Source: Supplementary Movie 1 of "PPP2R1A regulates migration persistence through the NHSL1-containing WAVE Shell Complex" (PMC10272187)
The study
The authors look for proteins that control how long migrating cells keep their direction, in connection with the RAC1-WAVE-Arp2/3 pathway that builds branched actin in lamellipodia. One candidate is PPP2R1A, a scaffold subunit of the PP2A phosphatase complex, which they deplete with siRNA.

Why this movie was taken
It belongs to a 2D random migration assay of single MCF10A cells (human mammary epithelial line, immortalized but not transformed) on fibronectin-coated dishes. Left panel: cells transfected with a pool of non-targeting control siRNAs (si CTRL). Right panel: cells transfected with a pool of siRNAs against PPP2R1A. Greyscale videomicroscopy with a 10x objective, no fluorescent marker; the red lines are the manually tracked paths of the cells. The printed clock runs from 00:00 to 07:25 h over 90 frames, about 5 min per frame. Scale bar 40 µm.

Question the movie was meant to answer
Does depleting PPP2R1A change the shape of single cells or the way they move, compared with control cells, and if so how?

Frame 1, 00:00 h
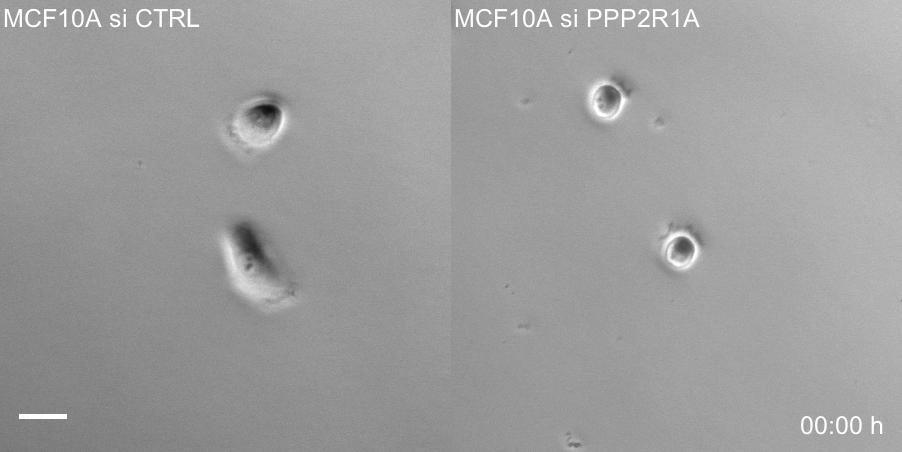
Single MCF10A cells crawl on fibronectin by coupling integrin adhesion to actin assembly. In migrating cells generally, RAC1 activates the WAVE complex, WAVE activates Arp2/3, and the branched actin pushes out a flat lamellipodium while myosin contracts the rear. A cell keeps its heading when protrusion feeds back on RAC1 and holds the front in one place. PPP2R1A is the scaffold that joins PP2A's catalytic and regulatory subunits, so depleting it could disturb the phosphorylation of many proteins, including any that maintain this feedback. Isolated cells have no neighbours to orient them, so their paths should reflect their internal polarity.

At the start, both control cells are spread and asymmetric. The upper one has a thick body set to one side of a thin, ruffled-looking skirt, and the lower one is stretched to about 70 µm with a broad, thin margin along one flank, probably lamellipodia. Both PPP2R1A-depleted cells are compact and round, under 30 µm across, with bright phase-like rims showing they stand tall, and only short, irregular projections on one side. They are poorly spread, but one frame cannot separate weak protrusion from late attachment, rounding for mitosis or poor health. No tracks are drawn yet, so speed and persistence remain unknown.

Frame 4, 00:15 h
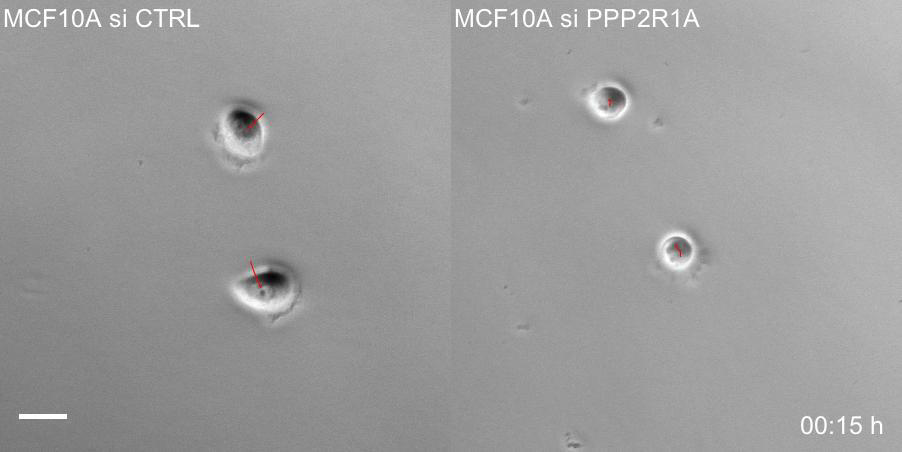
Both control cells are crawling with a stable front, coupling lamellipodial protrusion to retraction of the rear. The upper cell keeps its thin, ruffled skirt on the side it moves toward, and its track is nearly straight, about 18 µm long. The lower cell travels about 23 µm; its elongated upper end pulls in over the first 10 minutes while the ruffling margin at the opposite end persists, so that end, rather than the whole flank, was its front. Rear shortening of this kind probably reflects myosin contraction and adhesion release.

The PPP2R1A-depleted cells do protrude, but they do not hold a front. Small projections disappear from one side and reappear on another, while the bodies stay round. The lower cell shifts roughly 10 µm and then comes most of the way back; the upper one barely moves. This makes a simple absence of protrusion unlikely and fits poor front maintenance, though weak adhesion could also let projections collapse. Fifteen minutes is too short to judge persistence.

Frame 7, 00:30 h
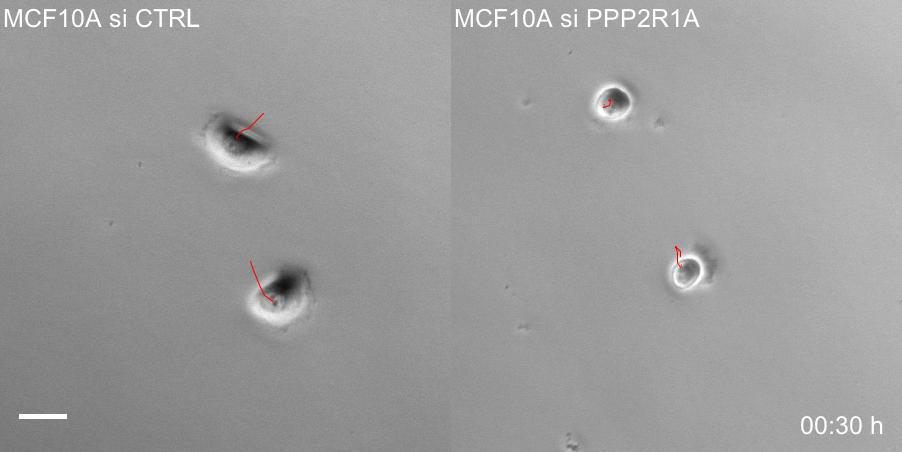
Both control cells keep moving with one continuous front, as expected if protrusion reinforces itself at the leading edge. The upper cell reorganizes around its heading: it widens across the direction of travel into a crescent about 60 µm wide, with thin ruffling margin along its forward side and a nearly straight rear edge, and advances about 12 µm. Broad, branched-actin lamellipodia probably support the front while actomyosin tension holds the rear. The lower cell draws in its tapered side end and advances about 15 µm. Its track bends gently, with ruffles extending round one flank, so it steers its front rather than replacing it.

The lower PPP2R1A-depleted cell also travels, about 17 µm, so it can move as far as a control cell over this interval. Yet its projections shift from the side it moves toward to the opposite flank by 00:30, again suggesting unstable polarity. The upper depleted cell elongates briefly at 00:25, then rounds up with little net movement. Weak adhesion remains possible.

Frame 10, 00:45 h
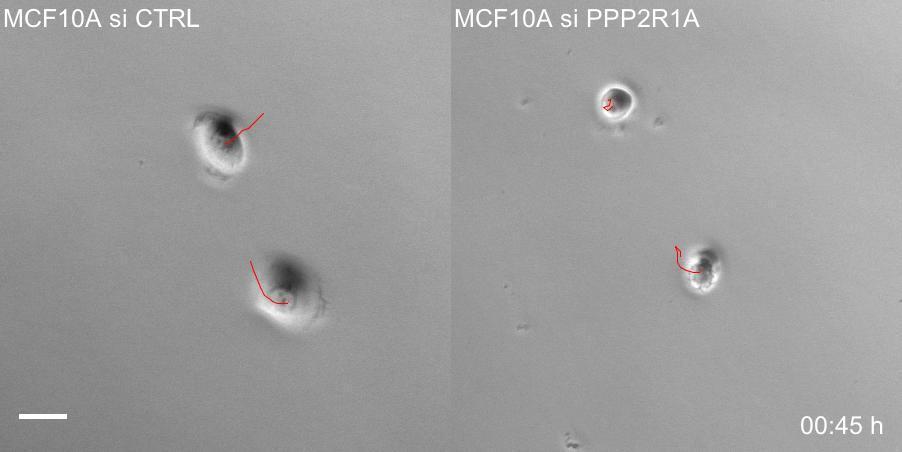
Both control cells steer by moving protrusive activity along an existing front. The lower cell's ruffles pass from its lower edge to the adjacent flank, and its body follows for about 11 µm, so its track bends smoothly. The upper cell advances about 10 µm while one arm of its crescent pulls in, probably by myosin contraction. By 00:45 its broad margin has narrowed to ruffles at one end and a thin lamella at the other; these may be competing fronts, and its next heading should show which wins.

The lower PPP2R1A-depleted cell turns sharply and travels about 16 µm toward the flank where projections had appeared by 00:30. Those projections therefore became a working front, rather than merely opposing movement as my last note implied. Its bright rim then breaks up into a lumpy outline, which could be partial flattening or blebbing. The upper depleted cell stays round and nearly stationary, with projections changing sides. Slow movement is thus not common to both depleted cells; frequent front replacement remains plausible.

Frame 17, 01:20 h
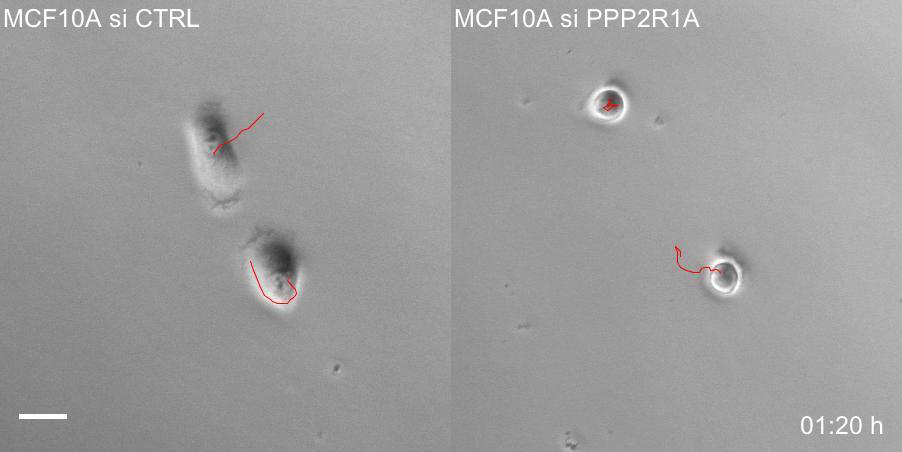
The control cells now show that a normal front can also split or be replaced. In the upper cell neither front has won: a broad ruffling lamellipodium advances at one end, ruffles strengthen at the other from about 01:10, and the cell stretches from about 65 to 95 µm. Opposing protrusions probably pull against each other, as the body moves only about 13 µm in 35 minutes. The lower cell first extends and narrows along its heading. Ruffles then build at its former rear by 01:10, the old front retracts by 01:20, and the body reverses. My earlier picture of controls steering only along one continuous front was therefore too simple.

The lower PPP2R1A-depleted cell is round again by 00:50, so its lumpy outline was transient. It still travels about 15 µm in a roughly constant overall direction, although its projections change sides almost every frame. The upper depleted cell does the same without net movement. The clearer difference so far is poor spreading and small, short-lived protrusions; weak adhesion could still explain both.

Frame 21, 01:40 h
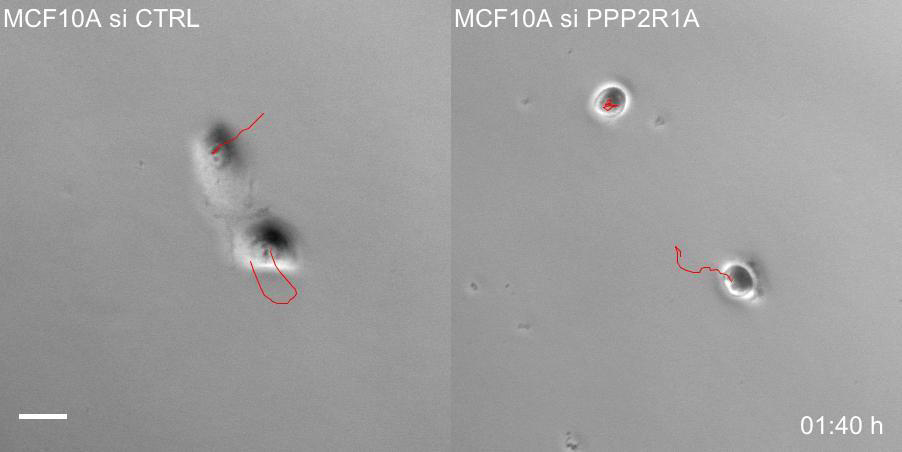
The lower control cell completes its reversal, making its former rear a committed front. Its old front retracts about 20 µm in the first 5 minutes and about 10 µm more by 01:30, then slows. This fast recoil probably reflects adhesion release and myosin contraction. The cell becomes compact, with ruffles along its new front and a straight, bright rear edge by 01:40, having moved nearly 30 µm.

The upper control cell extends its end nearest this neighbour, then withdraws its opposite end by about 20 µm between 01:35 and 01:40. Its earlier tug-of-war is therefore resolving, although its nucleus barely moves. The two ruffling margins appear to meet by 01:35 to 01:40, so cadherin adhesion or contact inhibition could now influence their headings.

The lower PPP2R1A-depleted cell advances about 12 µm while projections switch flanks. The upper one forms a projection at 01:30, loses it by 01:35, and stays put. Their protrusions still rarely consolidate into a broad front.

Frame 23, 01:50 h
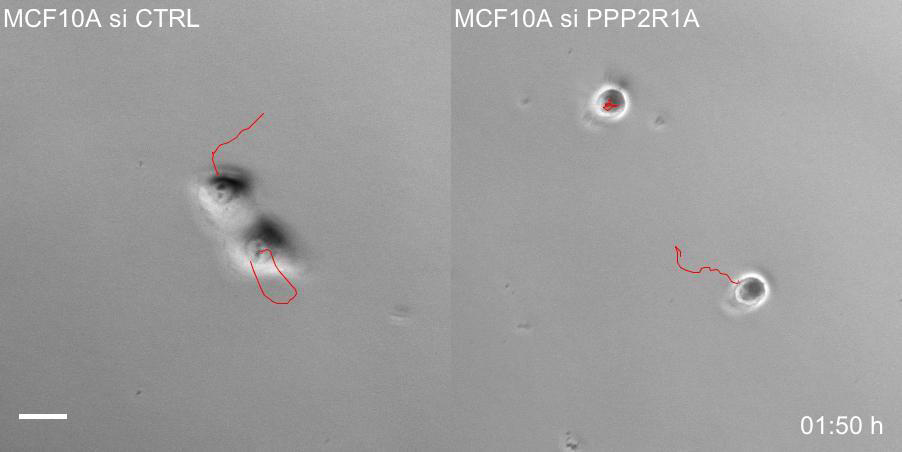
The upper control cell completes its tug-of-war: its far end lets go, and the nucleus and cell body, nearly still until now, move about 25 µm toward the neighbour in 10 minutes. The cell shortens as its rear catches up with the end nearest the neighbour, probably through myosin contraction after adhesion release. Stored tension can therefore make a control cell move in bursts.

The lower control cell nearly stops, shifting only about 5 µm toward one flank. The gap between the bodies closes, and its straight rear edge softens by 01:50 as a thin margin spreads there. Contact may be suppressing its front and permitting protrusion elsewhere, so these two tracks no longer report purely single-cell behaviour.

The lower PPP2R1A-depleted cell advances about 12 µm on its previous heading, although its projections switch from the leading side to a thin skirt behind by 01:45. That skirt persists to 01:50 and may be a trailing lamella rather than a new front. The upper depleted cell extends faint projections on opposite sides by 01:50 and stays put.

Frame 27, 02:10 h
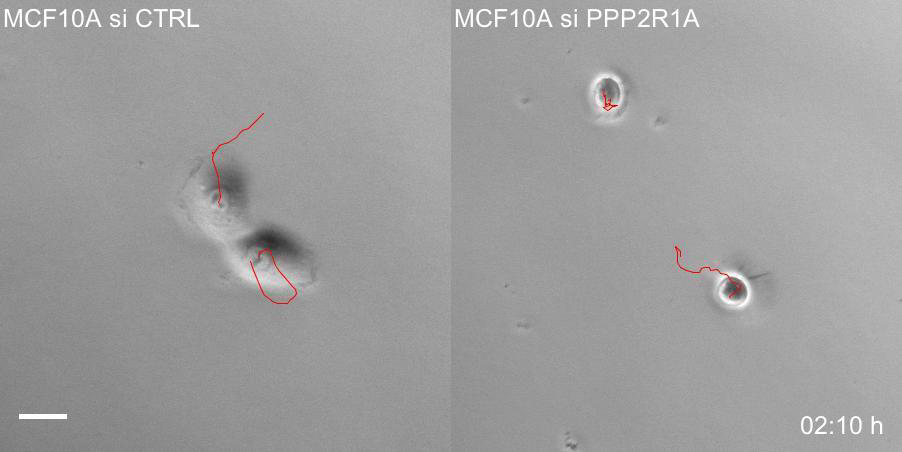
Both control cells stay joined while protruding away from their junction, the pattern expected if contact suppresses RAC1-driven lamellipodia locally and frees the opposite sides to advance. The upper cell's burst ends after one last step of about 8 µm by 01:55. Its nucleus then stalls while it flattens and spreads a ruffling margin along its outer flank, reaching toward its former rear by 02:10. The lower cell's body barely moves, but ruffles build at its end farthest from the neighbour. Persistent contact is probably held by cadherins, so separation is not assured.

The lower PPP2R1A-depleted cell reverses about 14 µm toward the skirt I took for a possible trailing lamella; that skirt was in fact a new front. By 02:10 it has vanished, and a thin spike, perhaps a retraction fibre, stands on the opposite side. The upper depleted cell elongates and moves about 9 µm, mostly early, after a projection at 01:55, so it is motile. Both can convert projections into movement but lose them within minutes.

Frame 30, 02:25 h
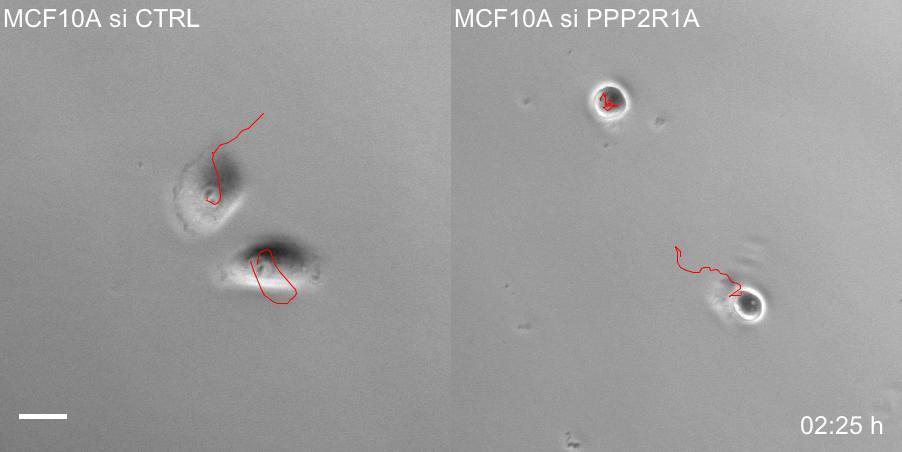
The control cells break their contact after about 45 minutes. The bridge between them thins by 02:15 to 02:20, and by 02:25 a clear gap of roughly 10 to 15 µm separates them. In the upper cell, the side that faced the neighbour becomes a straight, bright rear edge, while ruffles persist along its outer flank and the nucleus starts to follow, by about 10 µm. This repolarization fits contact inhibition of locomotion, with tension probably overcoming immature cadherin adhesions. The lower cell barely moves its nucleus but draws out to about 80 µm, with ruffles at both ends, perhaps another tug-of-war.

The lower PPP2R1A-depleted cell steps about 12 µm away from its last heading, with projections on its leading side at 02:15. A skirt appears on another flank at 02:20, and the body shifts about 10 µm that way, leaving an irregular projection behind by 02:25. Even without a neighbour, its front is replaced within minutes. The upper depleted cell drifts back about 6 µm.

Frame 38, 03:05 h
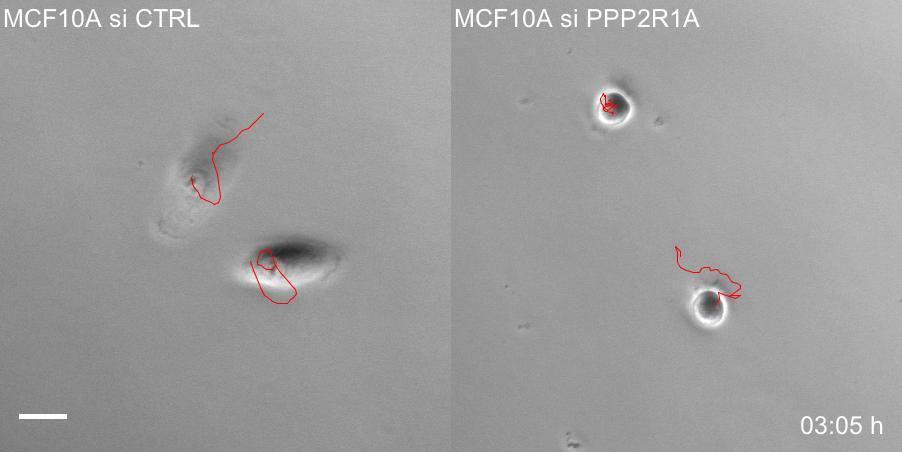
Both control cells, now free of each other, spread and stretch rather than run, so losing contact did not give either a lasting single front. The upper cell's nucleus follows its outer flank about 20 µm by 02:45, then stalls as the cell thins to roughly 100 µm with ruffles at both ends. Its straight rear edge is gone, so its repolarization was short-lived. The lower cell's nucleus barely moves while its far end creeps about 20 µm outward; the end nearest its neighbour recoils about 15 µm after 03:00, probably adhesion release as the far front wins.

The irregular projection I described as left behind the lower PPP2R1A-depleted cell was instead its next front: the body moves about 30 µm toward it by 02:40. Projections then pass to other flanks, the body backs up about 10 µm, and its outline turns lumpy at 02:50, perhaps by blebbing, before it rounds. A new skirt leads a smaller step by 03:05. Motility survives depletion, while direction and spreading remain poor. The upper depleted cell shifts only a few micrometres.

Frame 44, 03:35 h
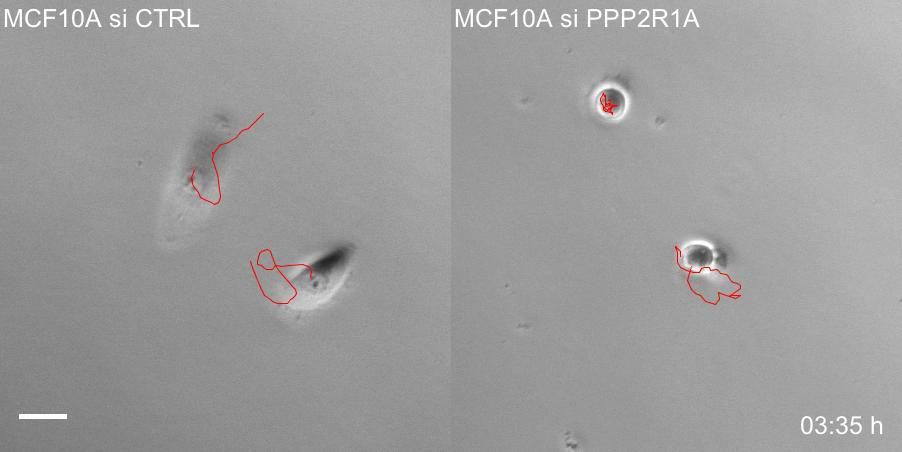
The lower control cell resolves its two-ended stretch and then turns. Its end nearest the neighbour recoils about 40 µm by 03:15, probably as adhesions release and stored actomyosin tension pulls the rear in, and the nucleus is carried toward the far front, as I expected. That front does not last: ruffles start on an adjacent flank at 03:20 and widen into a lamellipodium, so by 03:35 the cell is a crescent with a straight rear edge and its nucleus heads toward that flank. The nucleus moves nearly 40 µm. The upper control cell stays near 100 µm long with both ends spread, and its nucleus shifts less than 10 µm.

The lower PPP2R1A-depleted cell moves just as far, about 40 µm net over this half hour and nearly 60 µm along its path, while projections switch sides. A ruffled skirt spreads at 03:15, remains at 03:20 and is gone by 03:25. The run closes a loop that brings the cell back to within about 20 µm of where it began at 00:00: good speed, but little net displacement since the start. The upper depleted cell shifts only a few micrometres.

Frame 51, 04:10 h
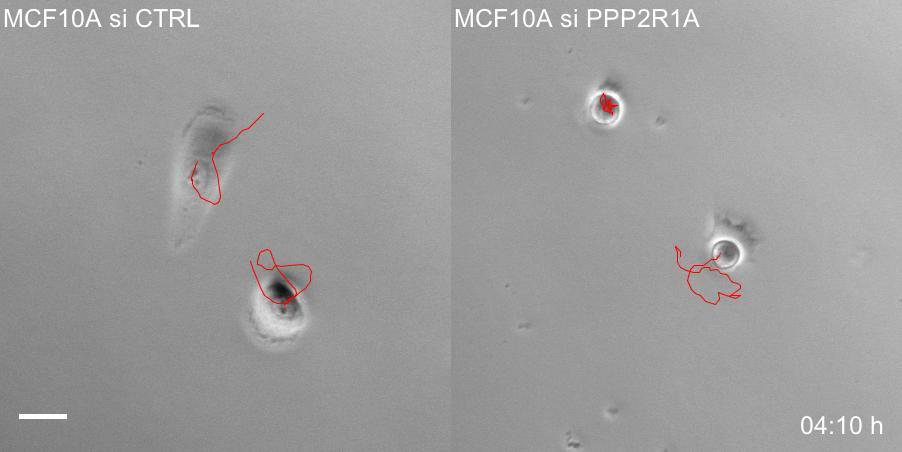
The lower control cell steers by confining its front to one end of its crescent and shedding the rest. Ruffles concentrate at that end by 03:45 while the outer flank becomes a smooth, bright edge, so the lamellipodium there has probably shut down. The opposite arm holds until 03:50, then recoils about 35 µm by 04:00, as expected if adhesions release under myosin tension. The nucleus, slow before this, moves about 30 µm in all behind a broad, ruffling front that persists to 04:10. In the upper control cell, ruffles strengthen at the end far from the neighbour and the other end tapers; its long tug-of-war may be resolving.

The lower PPP2R1A-depleted cell moves about 20 µm net in short zigzags, turns lumpy at 04:00 to 04:05, then rounds again with a ragged skirt on one side. The skirt is broad for this cell, so depletion does not prevent wide protrusion; whether it lasts is the test. The upper depleted cell shifts only a few micrometres as its projections change sides.

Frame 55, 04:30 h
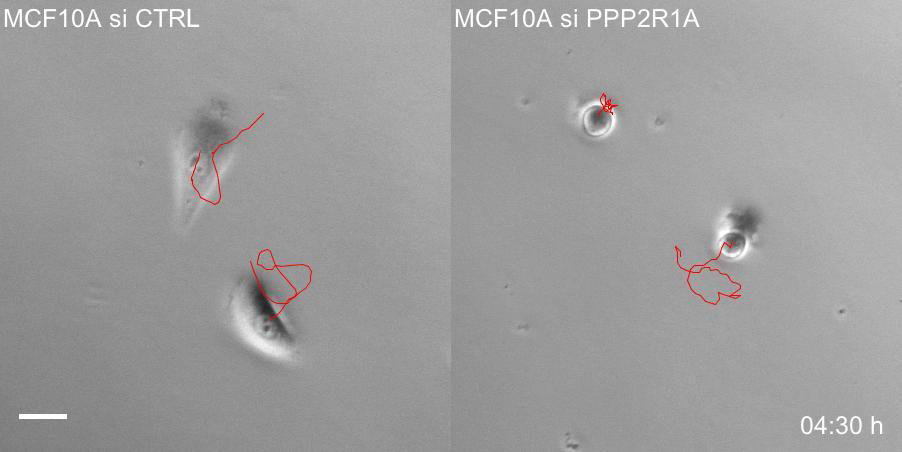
The lower control cell turns again without losing its front: protrusion passes from the ruffled end along the flank beside it, where faint ruffles remain by 04:30. The cell widens into a half-moon about 85 µm long with a straight rear edge, while its nucleus follows about 17 µm. This fits a broad Arp2/3-built lamellipodium opposed by actomyosin tension along the rear. The upper control cell's tug-of-war keeps resolving toward the end far from its neighbour: its tapered tail draws in about 12 µm, mostly after 04:25, and the nucleus moves about 8 µm.

The lower PPP2R1A-depleted cell's broad skirt fails the test. The body steps about 14 µm toward it by 04:15 as the skirt largely vanishes, then backs up by 04:25; a new skirt appears on the same side at 04:30. The depleted cell can therefore rebuild a wide protrusion, but does not sustain it. The upper depleted cell moves about 12 µm on one heading after a faint projection at 04:15, so some persistence over 15 minutes remains possible.

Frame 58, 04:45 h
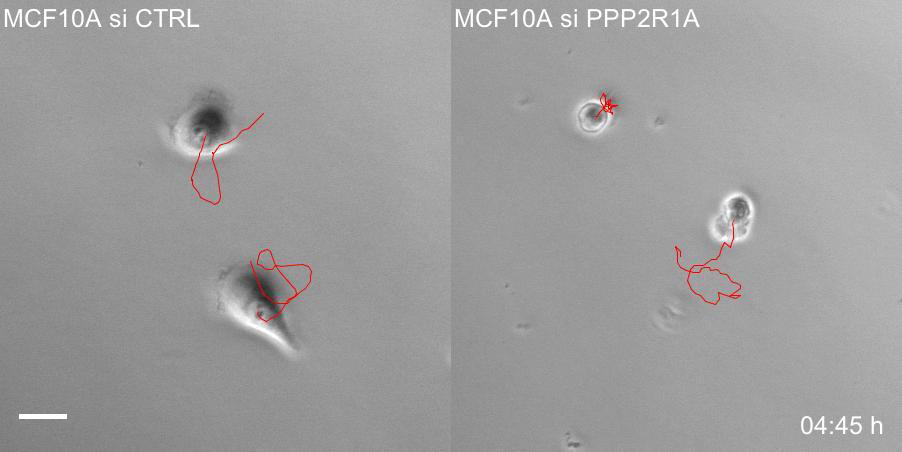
The upper control cell ends its long tug-of-war by letting go of its tail. Within the first 5 minutes the tapered end recoils about 40 µm while the nucleus shifts only about 8 µm. The rear then follows more slowly and the nucleus advances further, about 25 µm in all, so most of its movement comes after the recoil. The cell becomes compact, with a smooth, curved rear and ruffles at the front. Adhesion release under actomyosin tension probably explains this sequence. The lower control cell continues turning: a brief projection at its former front end disappears by 04:40, that end tapers into a tail, and ruffles broaden at the opposite end. Its nucleus hooks only about 10 µm so far.

The lower PPP2R1A-depleted cell steps about 20 µm toward its rebuilt skirt, which mostly vanishes by 04:35. Protruding twice on the same side suggests some directional memory despite unstable protrusions, which my earlier notes underweighted. Fully round at 04:40, it turns two-lobed by 04:45, perhaps by blebbing or a new protrusion; division is not yet excluded. The upper depleted cell shifts only a few micrometres.

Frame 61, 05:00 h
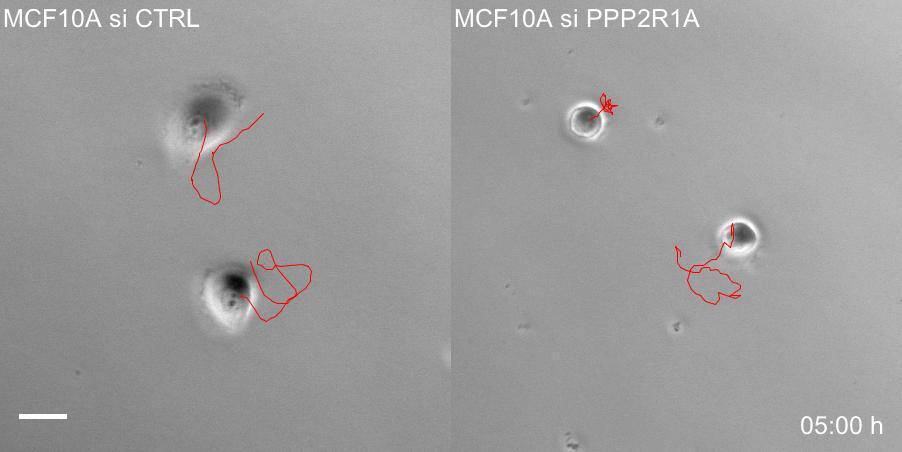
The lower control cell completes its turn by a tail-first sequence like its neighbour's. Its tail recoils about 40 µm by 04:50, and the nucleus advances about 25 µm with shrinking steps, probably as stored actomyosin tension is spent. The compact cell keeps ruffles at its front and a smooth edge behind, though a thin margin starts spreading on another flank by 05:00. The upper control cell re-spreads after its own recoil: its smooth rear softens and a thin margin grows beside it, ruffles extend along its front, and the nucleus creeps only about 7 µm. Recoil therefore restores compactness but does not secure one lasting front.

The lower PPP2R1A-depleted cell's two lobes merge into one ragged, then round body, so they were not daughter cells; blebbing or a brief protrusion remains possible. Faint projections appear on several sides at 04:55, and the body backs up about 10 µm by 05:00. The upper depleted cell drifts about 7 µm after a faint projection on that side, staying poorly spread.

